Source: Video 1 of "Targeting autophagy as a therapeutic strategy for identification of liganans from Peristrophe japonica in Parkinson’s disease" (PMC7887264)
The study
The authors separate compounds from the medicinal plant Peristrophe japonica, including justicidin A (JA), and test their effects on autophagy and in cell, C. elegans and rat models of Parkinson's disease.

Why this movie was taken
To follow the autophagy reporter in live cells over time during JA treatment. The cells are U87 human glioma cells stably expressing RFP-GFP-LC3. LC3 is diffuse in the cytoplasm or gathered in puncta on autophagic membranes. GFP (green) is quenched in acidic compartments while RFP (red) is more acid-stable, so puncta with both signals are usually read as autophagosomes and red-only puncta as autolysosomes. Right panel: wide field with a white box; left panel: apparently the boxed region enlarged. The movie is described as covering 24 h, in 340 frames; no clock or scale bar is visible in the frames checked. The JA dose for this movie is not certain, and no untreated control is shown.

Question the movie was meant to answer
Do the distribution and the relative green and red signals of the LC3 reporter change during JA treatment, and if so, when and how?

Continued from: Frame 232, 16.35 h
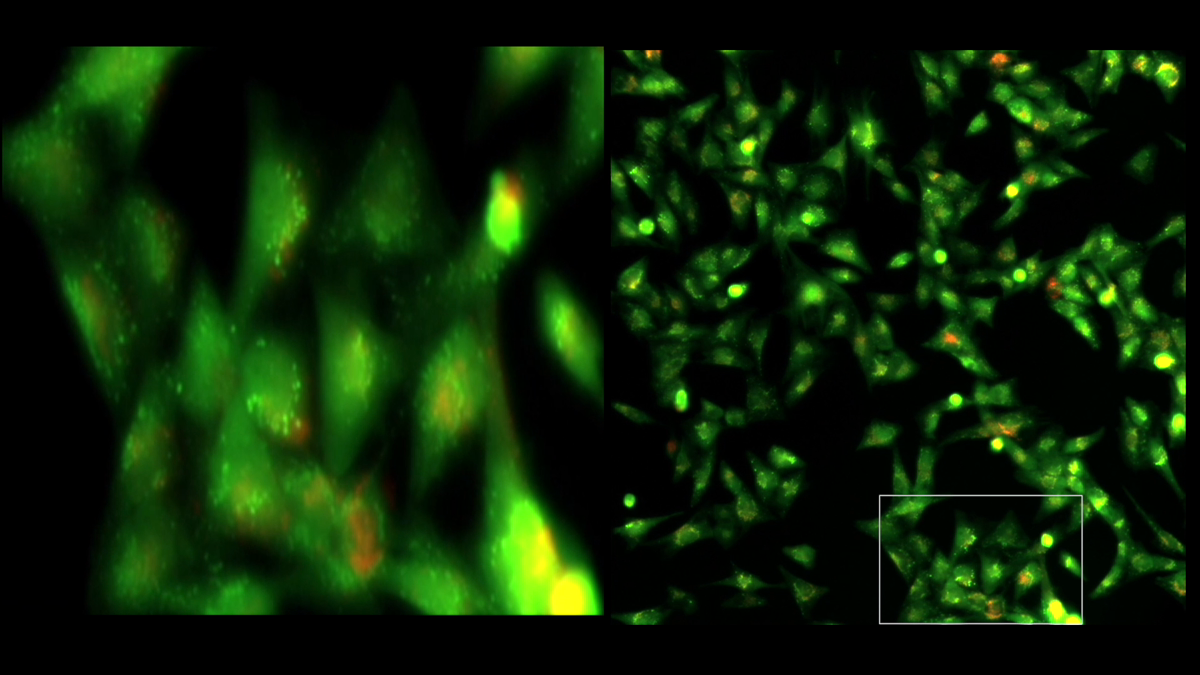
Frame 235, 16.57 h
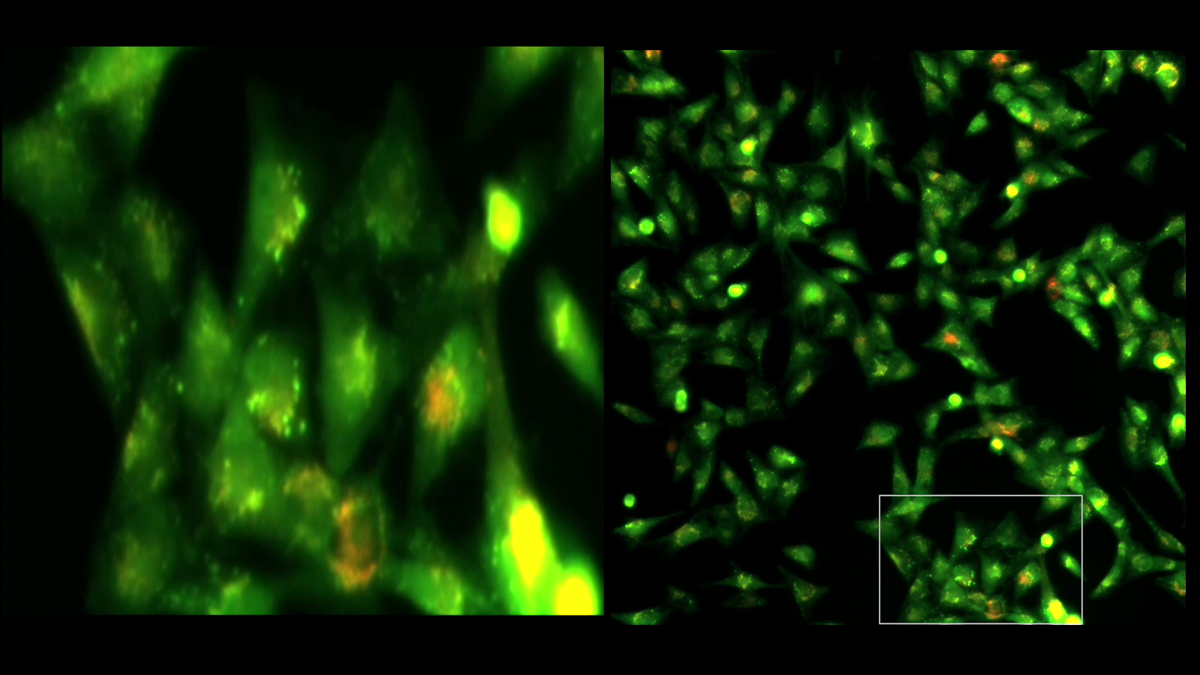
The autophagy system is probably still in its holding state, now seen with current RFP over current GFP. RFP in the enlarged cells is renewed between 16.35 and 16.42 h and lies on the cells again, then stays put to 16.57 h; lysosomal delivery would not be this synchronous. In the central cell, the separate RFP-rich spot disappears while its GFP-retaining puncta stay, as do the spindle cell's spots beyond its cluster, so these were left-behind RFP and not acidifying vesicles.

The renewed RFP is brighter than at 8.2 h in every enlarged cell examined, by about 1.2 to 1.7-fold, with GFP level or slightly lower. Further delivery to acidic compartments would do this, but a rise this even across cells could also come from display scaling. The cell to the side of the central one has a streaky RFP-rich perinuclear mass, and a lower cell an RFP-rich band around its nucleus, probably clustered autolysosomes. Central and spindle cells keep many GFP-bearing puncta, so acidification of the LC3 pool remains incomplete and differs between cells.

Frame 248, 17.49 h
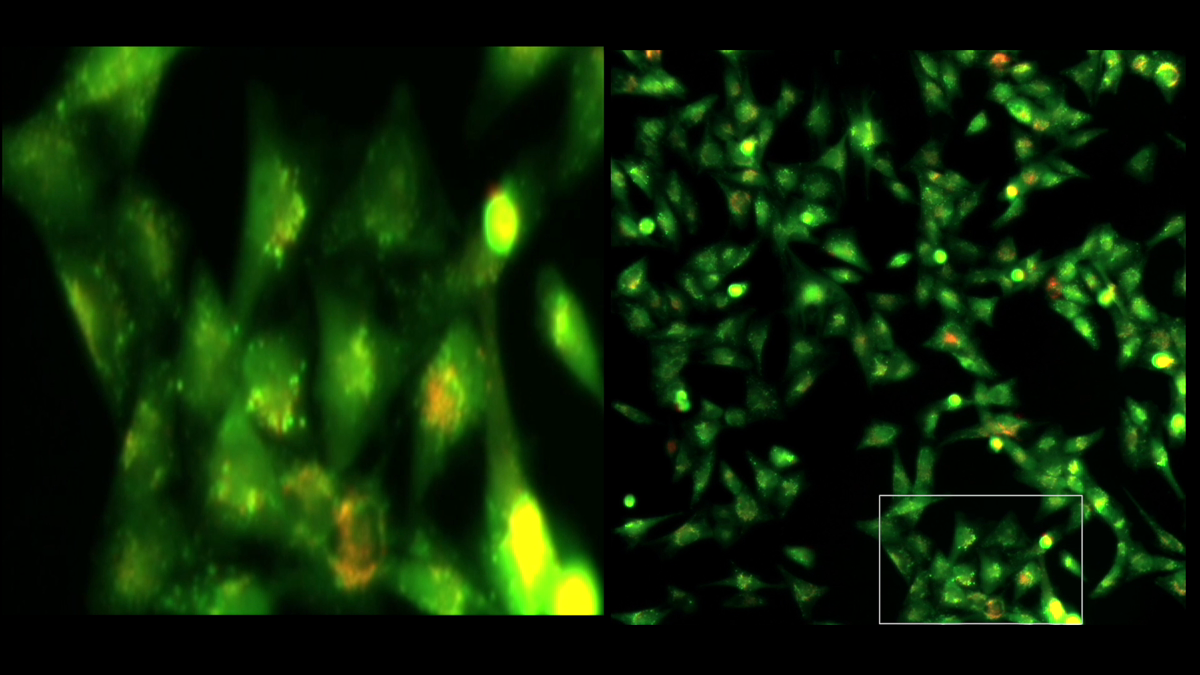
LC3 vesicles stay in their holding state over this hour, rearranging locally without a net gain or loss in number. In the central cell, GFP-retaining puncta along one nuclear flank shift between a loose row and small groups while the cluster below keeps its place. This fits short-range transport of existing autophagosomes better than new formation. In the cell to its side, GFP-bearing streaks remain along the edge of the streaky RFP-rich mass, so autolysosomes and less acidic LC3 vesicles probably share that perinuclear region.

In the spindle cell, RFP becomes easier to see between the GFP puncta from about 16.85 h, and the rounded cell regains a thin RFP cap by about 17.2 h. In the rounded cell the GFP moves while the RFP stays, so both are best explained by cells and vesicles shifting beneath the RFP image of 16.42 h, not by vesicles acidifying. Many GFP puncta persist; whether more LC3 is entering acidic compartments cannot be read from this interval.

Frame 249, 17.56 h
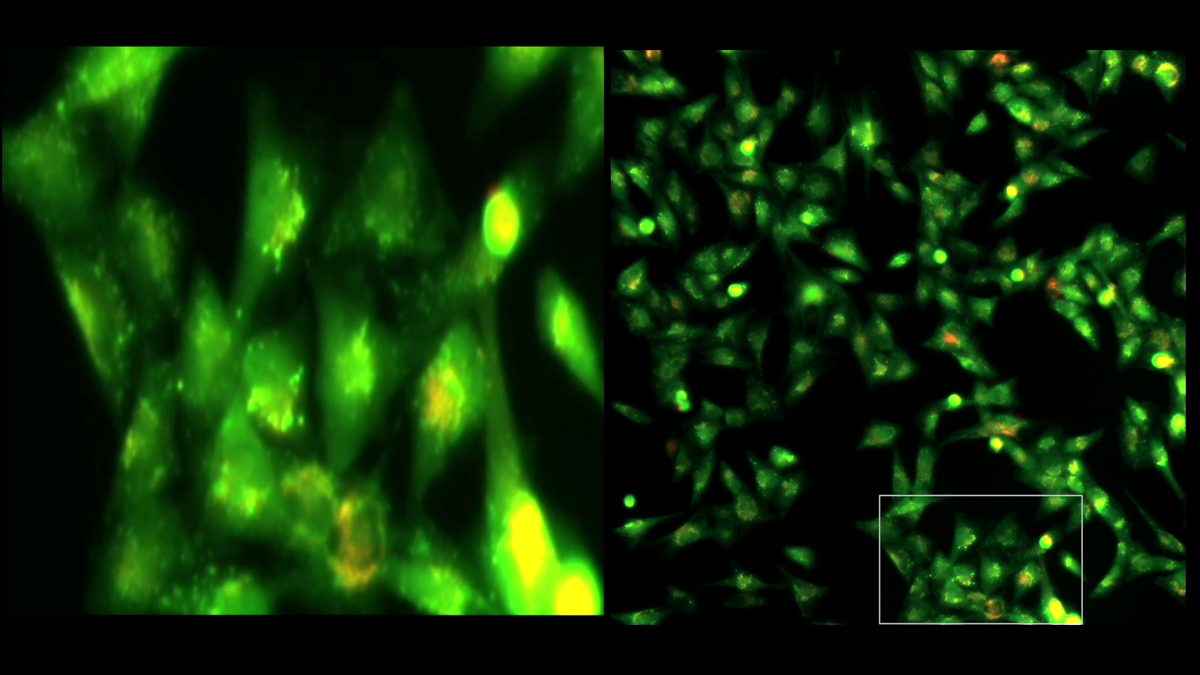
The autophagy system probably stayed in its holding state over these four minutes, although the enlarged cells suddenly look richer in GFP. The rise affects soluble LC3 in the cytoplasm and over the nuclei as much as the puncta, and it appears in every enlarged cell at once, while the same cells in the wide field do not brighten. New synthesis could not raise the reporter this fast, and recruitment to autophagosomes would drain the diffuse pool rather than brighten it. A change in display or exposure fits best.

The RFP-rich perinuclear masses now look more mixed, but they keep their extent. Loss of lysosomal acidity could unquench GFP there, but would not brighten soluble LC3, so this is no evidence of neutralised lysosomes. The central cell's GFP-retaining puncta keep nearly the same arrangement along the nuclear flank and in the cluster below, with no clear new vesicles. GFP-to-RFP balance should not be compared across this step.

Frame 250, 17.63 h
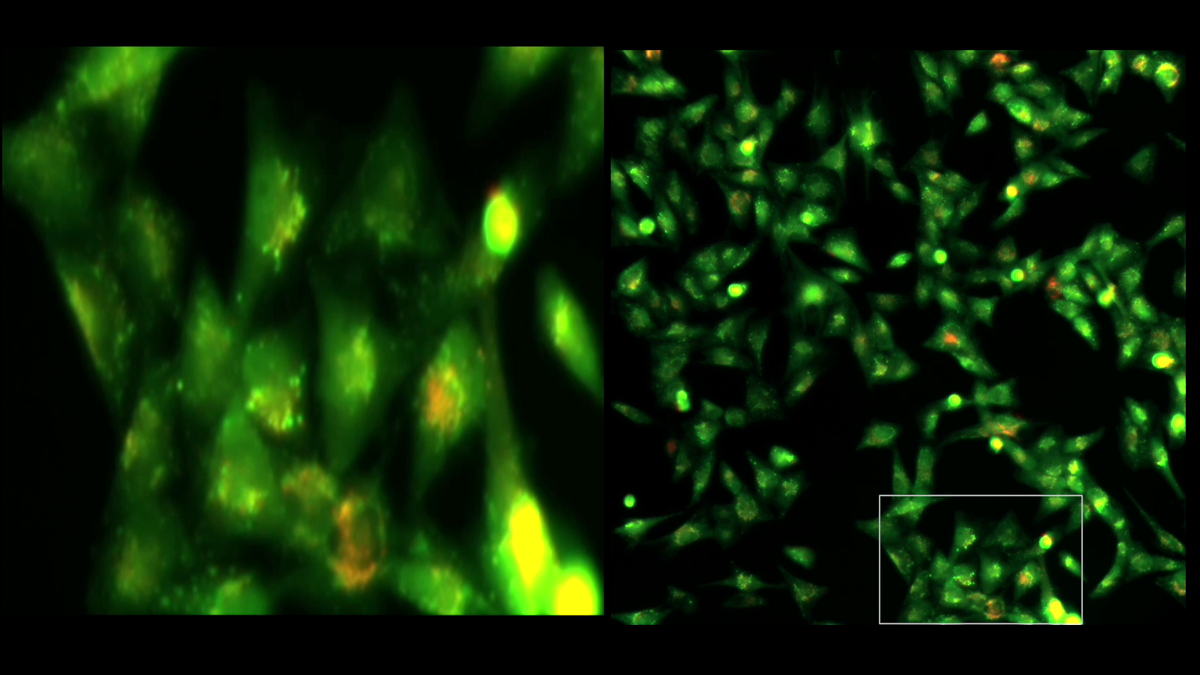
The autophagy system still appears to be in its holding state, and the GFP surge at 17.56 h now looks like a single-frame fluctuation. GFP falls back together in the soluble pool, over the nuclei and on the puncta of every enlarged cell, while the same cells in the wide field stay unchanged. Acid quenching would dim GFP only on LC3 inside lysosomes, and degradation would not clear soluble reporter from all these cells within minutes, so a brief exposure or display change fits best. The RFP-rich perinuclear masses look more RFP-weighted again simply because GFP fell over the same RFP, so this says nothing about delivery to lysosomes.

The only likely biological change is local: in the central cell, the GFP-retaining puncta along one nuclear flank shift from a short streak into more separate spots, while the cluster below persists. Existing autophagosomes probably moved a short distance along microtubules, although slight refocusing could contribute.

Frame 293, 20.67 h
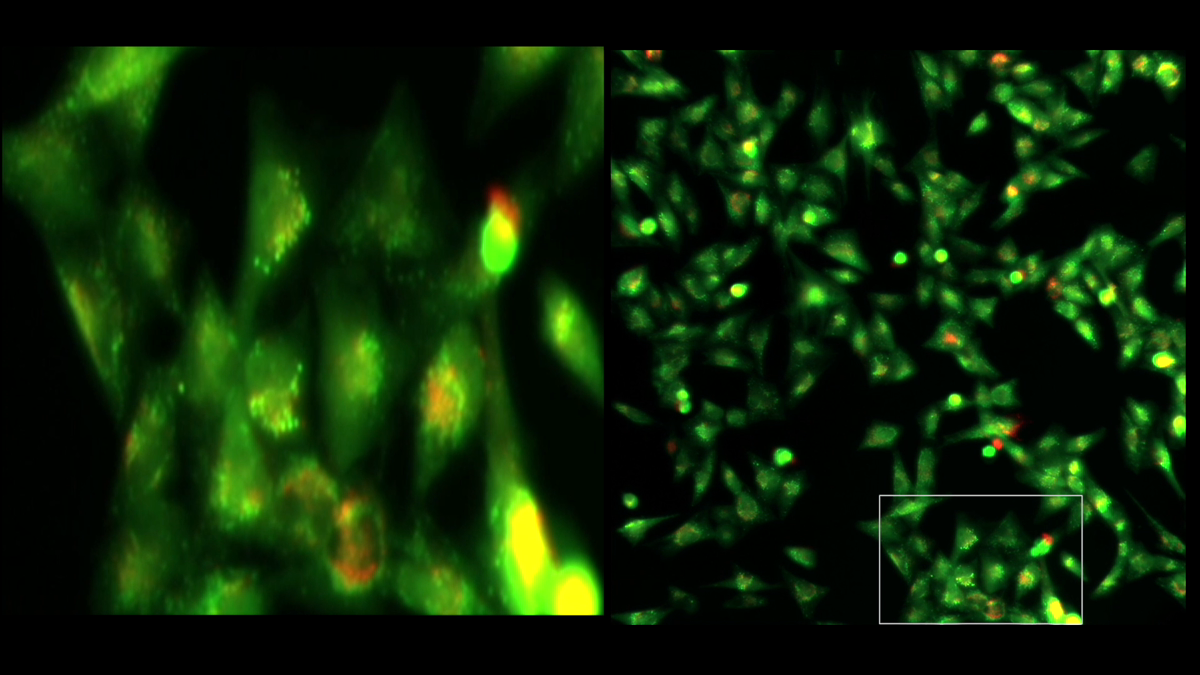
LC3 vesicles keep rearranging around the nuclei, with a small further build-up of roughly a tenth in detectable GFP-retaining puncta. In the central cell, they hold a row along one flank and the cluster below, growing a little crisper. Those trailing from the spindle cell's nucleus spread into a looser chain, probably by short-range transport. GFP-positive dots also become clearer around the RFP-rich mass of the cell to the side. Many vesicles therefore remain weakly acidic, whether through continued formation or slow clearance; slightly sharper focus may account for part of the gain.

Delivery to lysosomes cannot be judged here. The enlarged rounded cell's GFP body slides steadily away, by nearly half its width, while its RFP stays put, and other rounded cells separate by different amounts. RFP is therefore still the image of 16.42 h.

In the wide field, at least two cells lose their spread shape: an elongated one is round by about 19.3 h and a broad angular one by about 19.7 h. Both keep bright soluble GFP. They may be entering mitosis, detaching or responding to stress.

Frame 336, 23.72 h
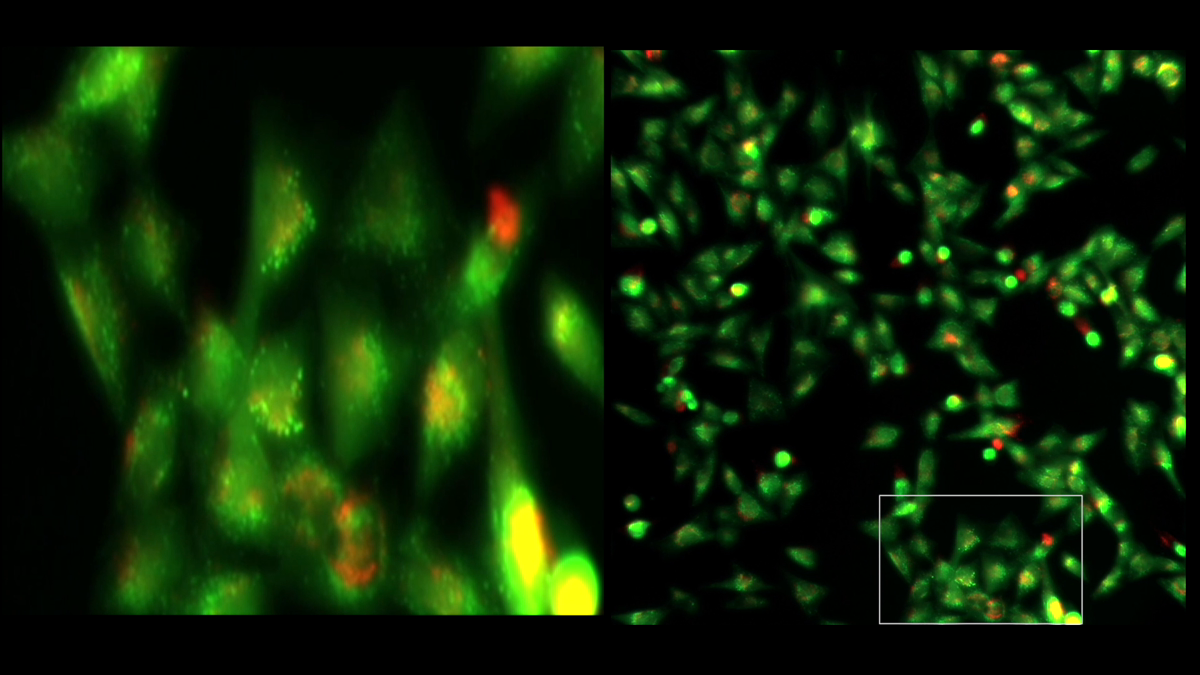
LC3 stays on GFP-retaining vesicles, with local rearrangement and no net gain: detectable puncta hold to about 22 h, then fall slightly. The central cell keeps its perinuclear cluster while puncta line up more clearly along the nuclear flank. GFP-positive dots also persist beside the nuclei of its neighbours and around the RFP-rich mass. Weakly acidic vesicles therefore remain, through continued formation, slow clearance or both, but they are no longer increasing.

The enlarged rounded cell, round since the start, becomes two-lobed abruptly by 21.2 h, then spreads and dims by 21.7–22.2 h before narrowing. It is probably flattening onto the substrate; thinning explains the dimming better than acid quenching. Division is possible, but two separate daughters are not resolved, and some 21 h of rounding is far longer than an ordinary mitosis. Its RFP stays behind, so late lysosomal delivery cannot be tested.

In the wide field, several more spread cells round up, especially after 22.2 h. Mitosis, detachment or drug toxicity could each explain this, and without a control it cannot be attributed to justicidin A.

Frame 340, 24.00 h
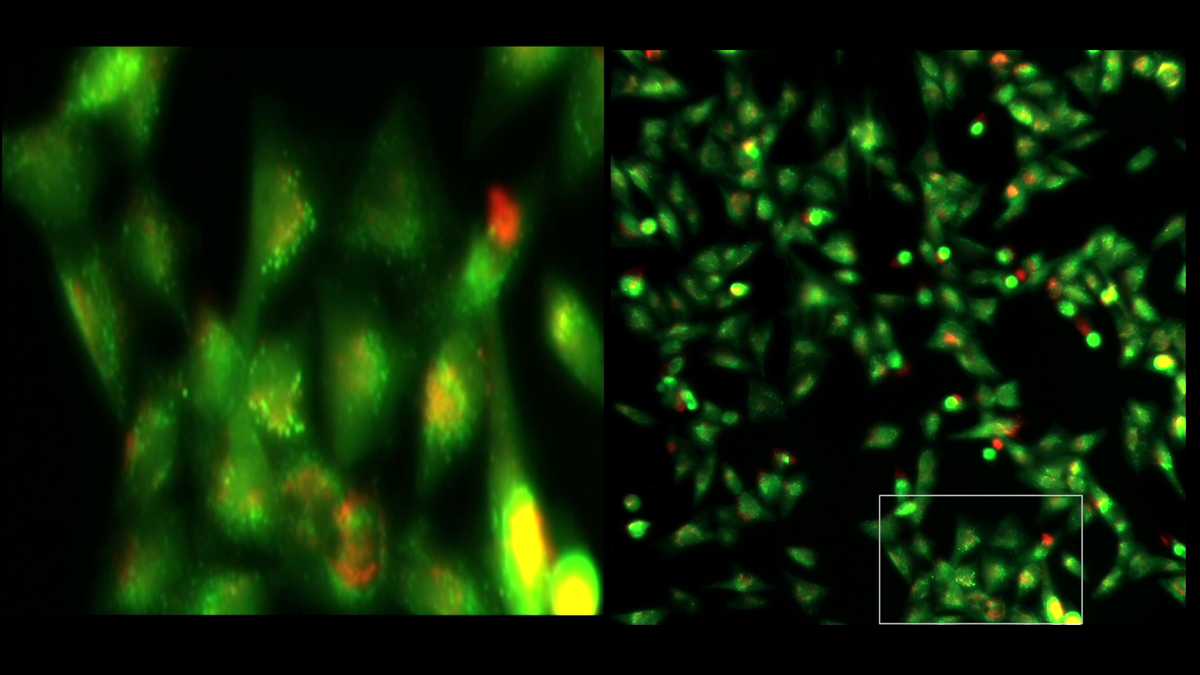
One rounded cell in the wide field probably dies at the very end. It is the broad angular cell that had rounded up by about 19.7 h, so it stayed round for more than four hours without visibly dividing. It remains bright with soluble GFP-LC3 through 23.93 h, then by 24.00 h has lost nearly all of it, keeping only a small GFP-bearing remnant. Plasma-membrane rupture would release soluble reporter within minutes and leave bound or trapped protein behind; sudden detachment leaving a fragment is the main alternative. Lysosomal quenching would not empty a whole cell this way, and neighbours stay unchanged. RFP still marks the spot, but that channel has not been renewed and only records where the cell once lay. Death or detachment is thus likely for this cell, though its link to justicidin A or autophagy is unknown.

In the enlarged cells, GFP-retaining puncta around the central and spindle nuclei hold their arrangement. The movie therefore ends with about three times as many detectable GFP-retaining puncta as it began with, but whether formation rose or clearance slowed remains unresolved.

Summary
LC3 moves from a soluble pool onto autophagic membranes; after lysosomal fusion, acid quenches GFP before RFP. At 0 h, these U87 cells hold mostly soluble LC3, a few GFP-positive puncta and faint perinuclear RFP-enriched patches, consistent with low, uneven basal autophagy. GFP-retaining puncta begin to increase within the first hour and are up about 60% by 1.9 h. Their number then holds to about 8 h while vesicles gather near nuclei, rises again by nearly half from 8.5 to 14.3 h, creeps up to about 22 h and falls slightly by 24 h, ending near three times the starting count. Focus changes add uncertainty, but the long rise is also seen between frames of similar sharpness. The soluble pool is not exhausted, and many puncta keep GFP, so acidification of the LC3 pool stays incomplete.

RFP was not followed continuously. It is renewed only near 8 and 16 h (8.21 and 16.42 h in the enlarged cells), so the movie holds three RFP states. Perinuclear RFP is stronger at each, most clearly between 0 and 8 h. RFP spots and crescents that separate from GFP between renewals are old RFP left behind by moving cells, not acidified vesicles. Several spread cells round up after about 19 h, and one of them probably dies or detaches by 24.00 h.

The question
Yes for distribution, and partly for the GFP–RFP balance. Sparse puncta at 0 h become more numerous by 1.9–2.7 h and again from 8.5 to 14.3 h, then remain as perinuclear groups. Between the first RFP image and that of 8.21 h, bright perinuclear RFP rises about 1.7 to 4-fold in the enlarged cells, least in the cell already rich in it, while GFP changes by no more than about a third. By 16.42 h it is a further 1.2 to 1.7-fold higher, evenly enough that display scaling could account for it. This favours growing delivery to acidic compartments alongside persistent GFP-positive vesicles, but altered black level or focus could contribute. The separation at 14.30 and 24.00 h pairs current GFP with old RFP, and the GFP surge at 17.56 h is an exposure or display change. Without an untreated control or a flux block, the movie cannot attribute puncta to justicidin A or separate faster formation from slower clearance.

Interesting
1. GFP-retaining puncta persist around nuclei for many hours while perinuclear RFP grows. Delivery may continue beside continued formation, or acidification may be slow. The latter deserves a test, because a derivative of a related arylnaphthalene lignan inhibits V-ATPase and raises autophagosomes without autolysosomes (PMC6591302); the RFP rise here argues against a complete block of that kind. Persistence is fairly certain; the cause is not. Bafilomycin A1 with and without justicidin A, LysoTracker and tracking of individual vesicles would separate these.

2. Neighbouring cells differ: some carry large RFP-rich perinuclear masses, while the central and spindle cells are dominated by GFP-bearing puncta. Lysosomal content, reporter expression or autophagic history could differ. I am moderately sure of the difference, judged at the RFP renewals. LAMP1 staining and single-cell GFP/RFP ratios with both channels taken at every time point would test it.

3. Several spread cells round up from about 19 h, more of them after 22.2 h, although many rounded cells are present from the start and their total does not clearly exceed earlier levels. One that rounded by 19.7 h loses nearly all its soluble GFP between 23.93 and 24.00 h, after more than four hours without dividing. Mitotic arrest, toxicity or phototoxicity could explain this. Rounding is clear, death probable in one cell, and any link to autophagy unknown. Vehicle and unilluminated controls, a DNA marker, a membrane-permeability dye and ATG5-deficient cells would help.

